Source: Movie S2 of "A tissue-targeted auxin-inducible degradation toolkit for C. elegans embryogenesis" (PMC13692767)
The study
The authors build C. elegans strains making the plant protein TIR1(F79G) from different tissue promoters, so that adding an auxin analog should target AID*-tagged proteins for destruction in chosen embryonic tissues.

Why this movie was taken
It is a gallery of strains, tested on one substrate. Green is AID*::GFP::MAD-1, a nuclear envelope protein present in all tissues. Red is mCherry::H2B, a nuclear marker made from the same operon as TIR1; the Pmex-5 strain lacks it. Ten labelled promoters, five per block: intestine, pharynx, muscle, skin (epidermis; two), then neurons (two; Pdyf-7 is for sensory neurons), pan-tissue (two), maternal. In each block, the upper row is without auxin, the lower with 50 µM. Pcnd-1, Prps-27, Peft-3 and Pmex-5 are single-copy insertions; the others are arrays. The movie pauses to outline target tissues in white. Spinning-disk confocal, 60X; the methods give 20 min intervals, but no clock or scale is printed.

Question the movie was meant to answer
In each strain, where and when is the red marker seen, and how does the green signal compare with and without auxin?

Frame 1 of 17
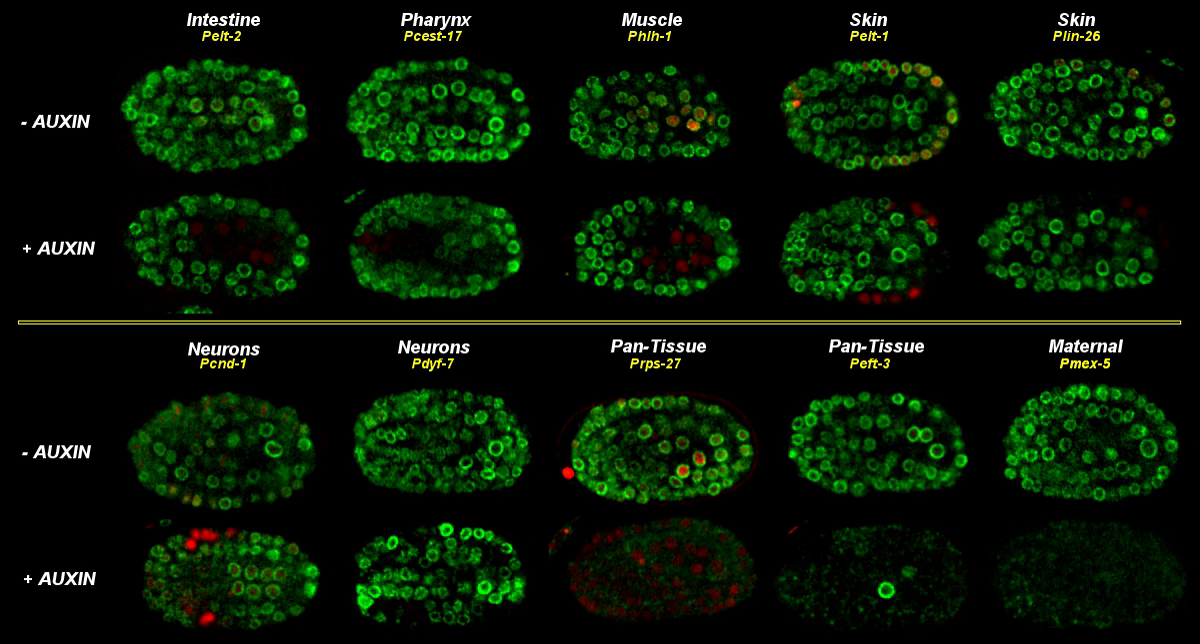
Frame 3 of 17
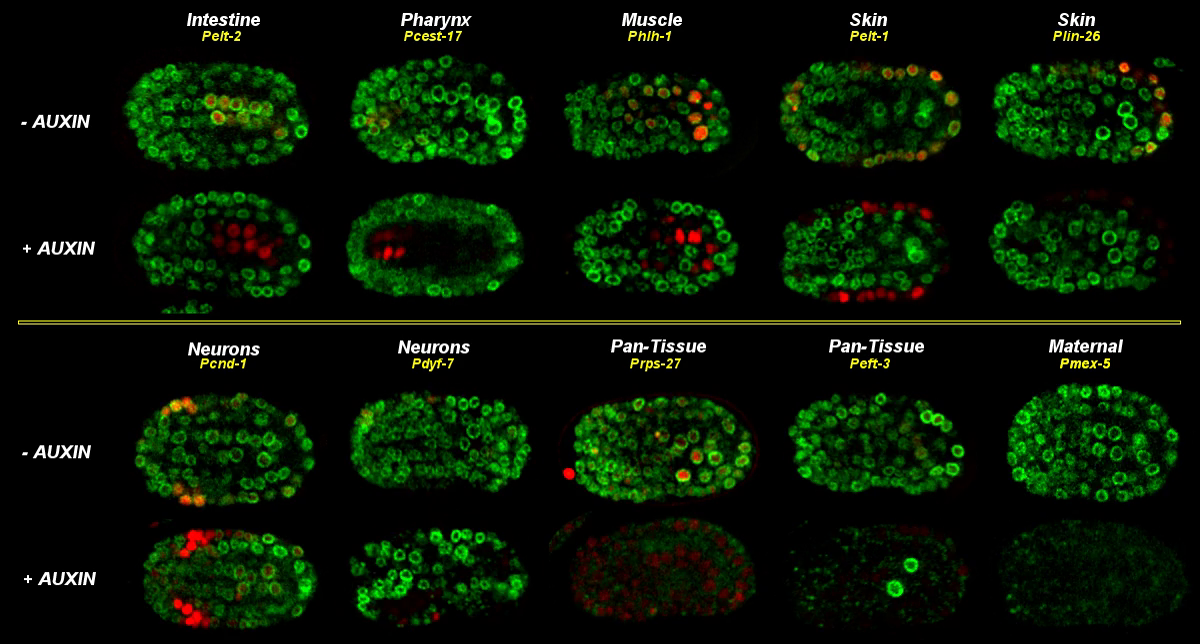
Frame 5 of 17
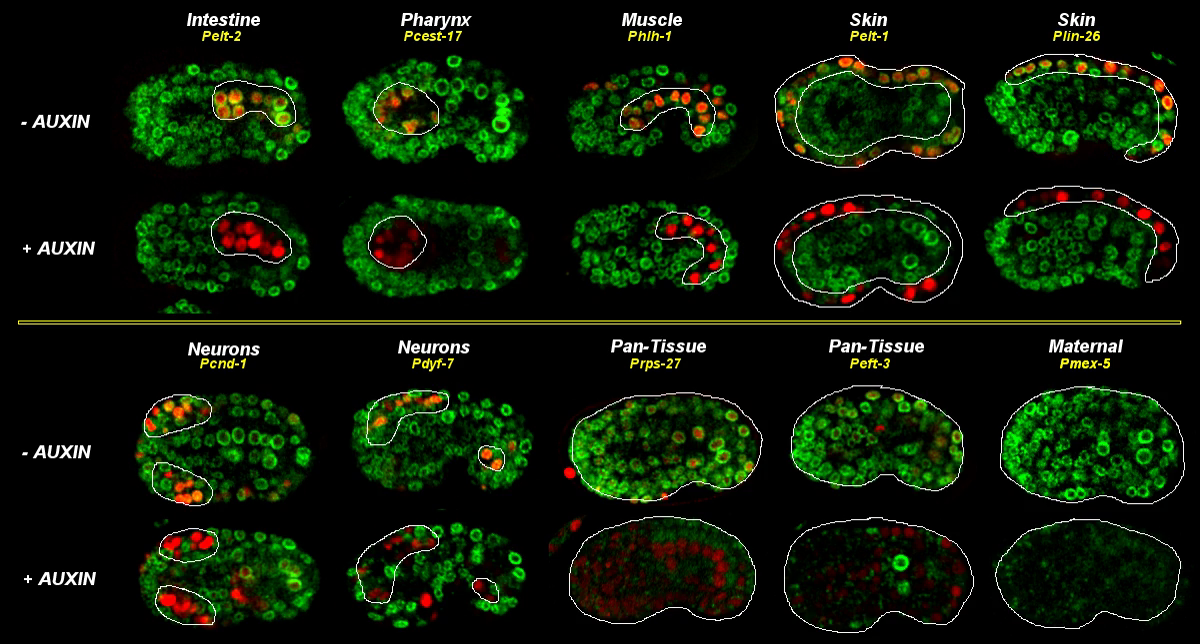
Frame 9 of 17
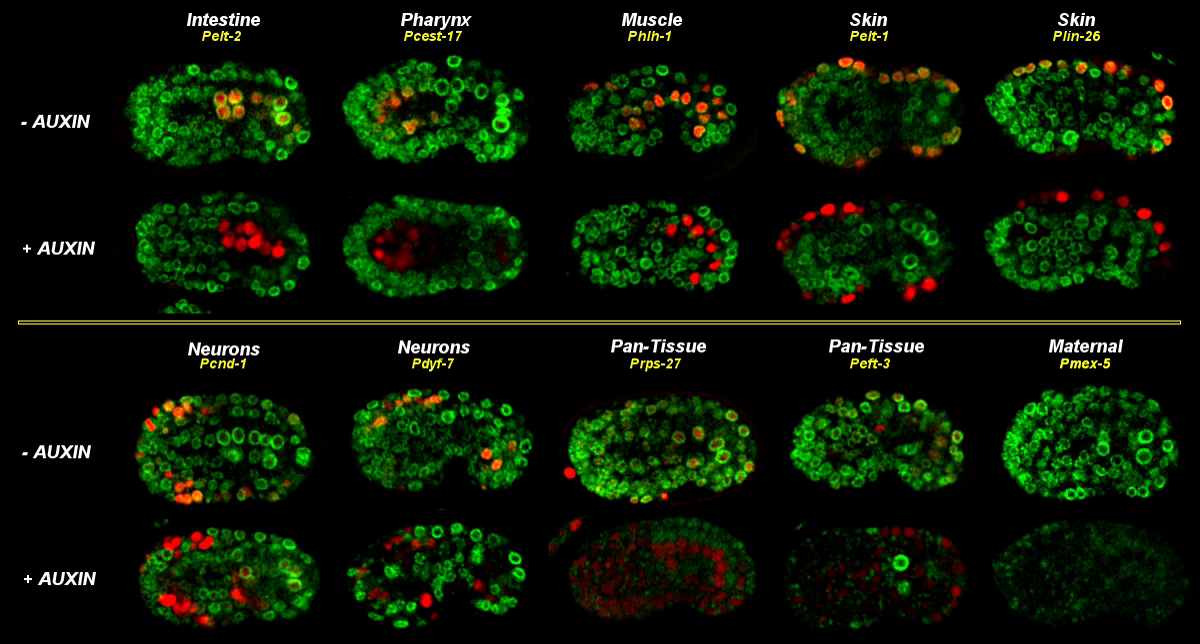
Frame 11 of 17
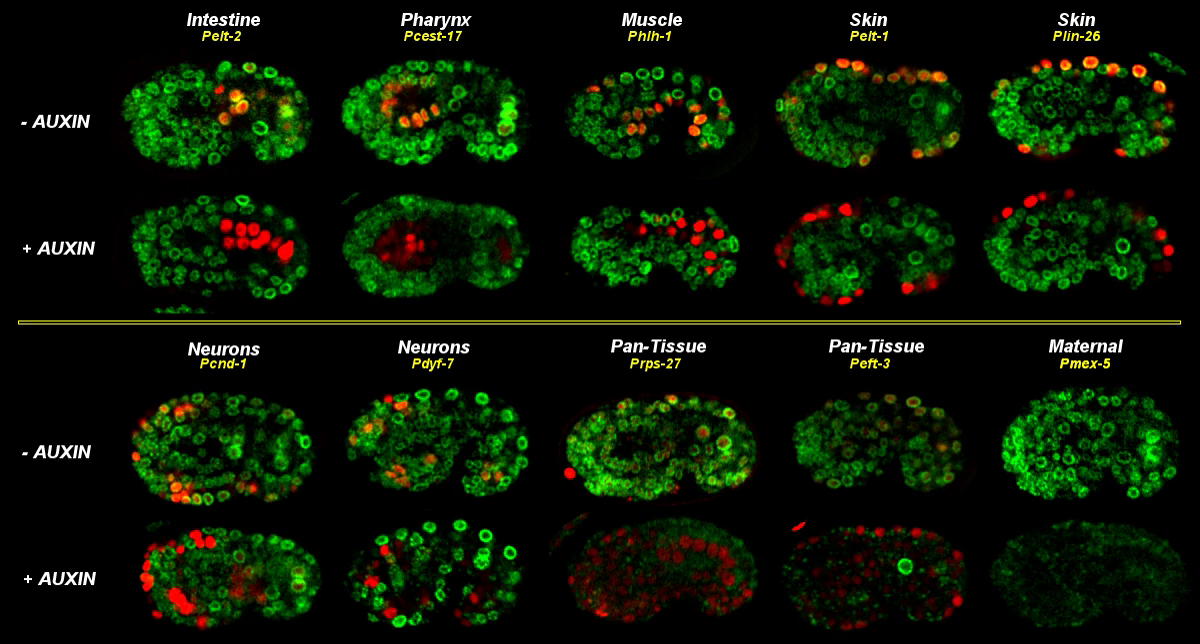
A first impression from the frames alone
Nearly complete MAD-1 loss precedes detectable H2B from the same operon. Seen: at frame 1 almost all somatic rings are already gone, while H2B is scarcely visible; it is scattered by frame 5 and widespread by 13. The reporter therefore does not tell when degradation begins. Inference: very little TIR1 may suffice, mCherry may mature slowly, the downstream operon gene may be expressed less, or some TIR1 may be inherited. Maternal TIR1 alone fits less well because the spared pair should also have been cleared, unless it resynthesised MAD-1.

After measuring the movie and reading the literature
Protein vanishes before its red marker appears
In one auxin-treated worm embryo the target protein is already gone from body cells at least one or two 20-minute frames before most nuclei show the red marker made with the degradation enzyme, a lag the authors already report and attribute to slow mCherry maturation.

Two things first. TIR1 itself was never measured, so why red lags is untested. And the claim rests on one treated embryo.

In that embryo the observation holds. At frame 1 somatic MAD-1 rings are gone while a pair of nuclei in the same plane stays bright. Green-dark area is 86%, against 7% in the untreated embryo, and none of it is red. With debris masked, red nuclei number 0, 1, 6, 22 and 32 at frames 1, 2, 3, 4 and 9; treated Pmex-5, which lacks mCherry, gives none. The measure does find red where it exists: 49 spots in treated Prps-27 at frame 1.

Some measurements limit this. A lower threshold finds 3 red spots in the treated embryo at frame 1, and the untreated Peft-3 embryo, apparently one frame older, already has 3 clear ones. Red is thus scarce at this age, not absent. Of nine treated reporter strains, two show a green gap essentially without red at frame 1 (Peft-3, Pdyf-7), two are suggestive (Pcest-17, Plin-26), and five are already red. The last five were filmed too late to test a lag. Movies S1 and S4 could not test it.

The movie starts after clearance, so it gives only a minimum lag. Fig. S3B adds the start: its +60 min panel matches frame 14 by eye, with the same debris beside the egg, and its -120 min panel shows many rings and no visible nuclear red. Counting back, MAD-1 went between about -120 and -100 min, and most nuclei turned red at -60 to -40. The untreated panel matches frame 13 instead, so this may be a frame out.

The rings at -120 min argue against maternal TIR1, because embryos entered auxin at the 2- to 32-cell stage. The insertion in that figure is described as germline-silenced, so the spared pair is best read as the primordial germ cells. The strain tables do not say which Peft-3 insertion is in the movie; the figure match is the link.

Slow mCherry maturation, a detection limit, weak downstream expression and potent TIR1 all fit. One review of worm red proteins treats mCherry as relatively fast, which cautions against maturation alone.

The paper already states the lag as about 20-40 min in some cases and removes the earlier timepoints from its plots. The finding is correct and known to the authors. What remains is one example, with a possibly longer lag that this sample cannot establish.

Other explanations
1) Maternal TIR1, about 7%. Against: 1 of 1 embryo in Fig. S3B still has somatic rings at -120 min although embryos entered auxin at the 2- to 32-cell stage, and the legend gives germline silencing of this insertion. For: authors attribute the earlier onset of the Chr. II insertion to germline expression. Not tested: paternal-only inheritance, rate of auxin entry.
2) TIR1 effective at low level, or downstream gene expressed less: about 25% as the main cause of the lag; not separable here. Fig. S1 notes for Plin-26 that mCherry can be expressed when TIR1 is not: the two products can be uncoupled, but in the opposite direction to this lag.
3) Display threshold alone: about 15% as the main cause. For: red rises smoothly from mean 1.9 to 58.9; a lower threshold already finds 3 spots at frame 1. It cannot explain the missing green.
4) Focus, stage or embryo artefact, about 3%. Against: the bright pair is in the same plane, and the untreated embryo has full rings.
5) Leaky, auxin-independent loss, about 1%: untreated Peft-3 keeps rings throughout.

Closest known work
Nearest: PMC13692767 (source, opened): same lag, 20-40 min, same likely reason. Left over here: one named embryo and strain, no new principle.
PMC4689222 (opened, passages): Peft-3::TIR1::mRuby in embryos; residual target stayed in cells with little or no red TIR1. TIR1 itself is tagged there; no onset lag in the passages read. In adults, degron-GFP fell by half within 20 min.
PMC8045686 (opened, passages): TIR1::F2A::BFP toolkit; BFP undetectable from one cdh-3p transgene. No embryonic onset timing in the passages read.
PMC11457934 (opened, passages): older red proteins appear late in worm embryos, but mCherry is listed as an exception to slow maturation.

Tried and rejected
The claim that Pcest-17 and Plin-26 repeat the lag was narrowed after measurement: 8% and 7% of their dark area is already red at frame 1, so they are only suggestive. Dark area can also include fluid or unlabelled space, and untreated Plin-26 is itself 11% dark. An earlier red count included debris or green leakage and was repeated with masking and three thresholds. Movies S1 and S4 could not test the claim. Prps-27 is red from frame 1 and cannot show a lag.

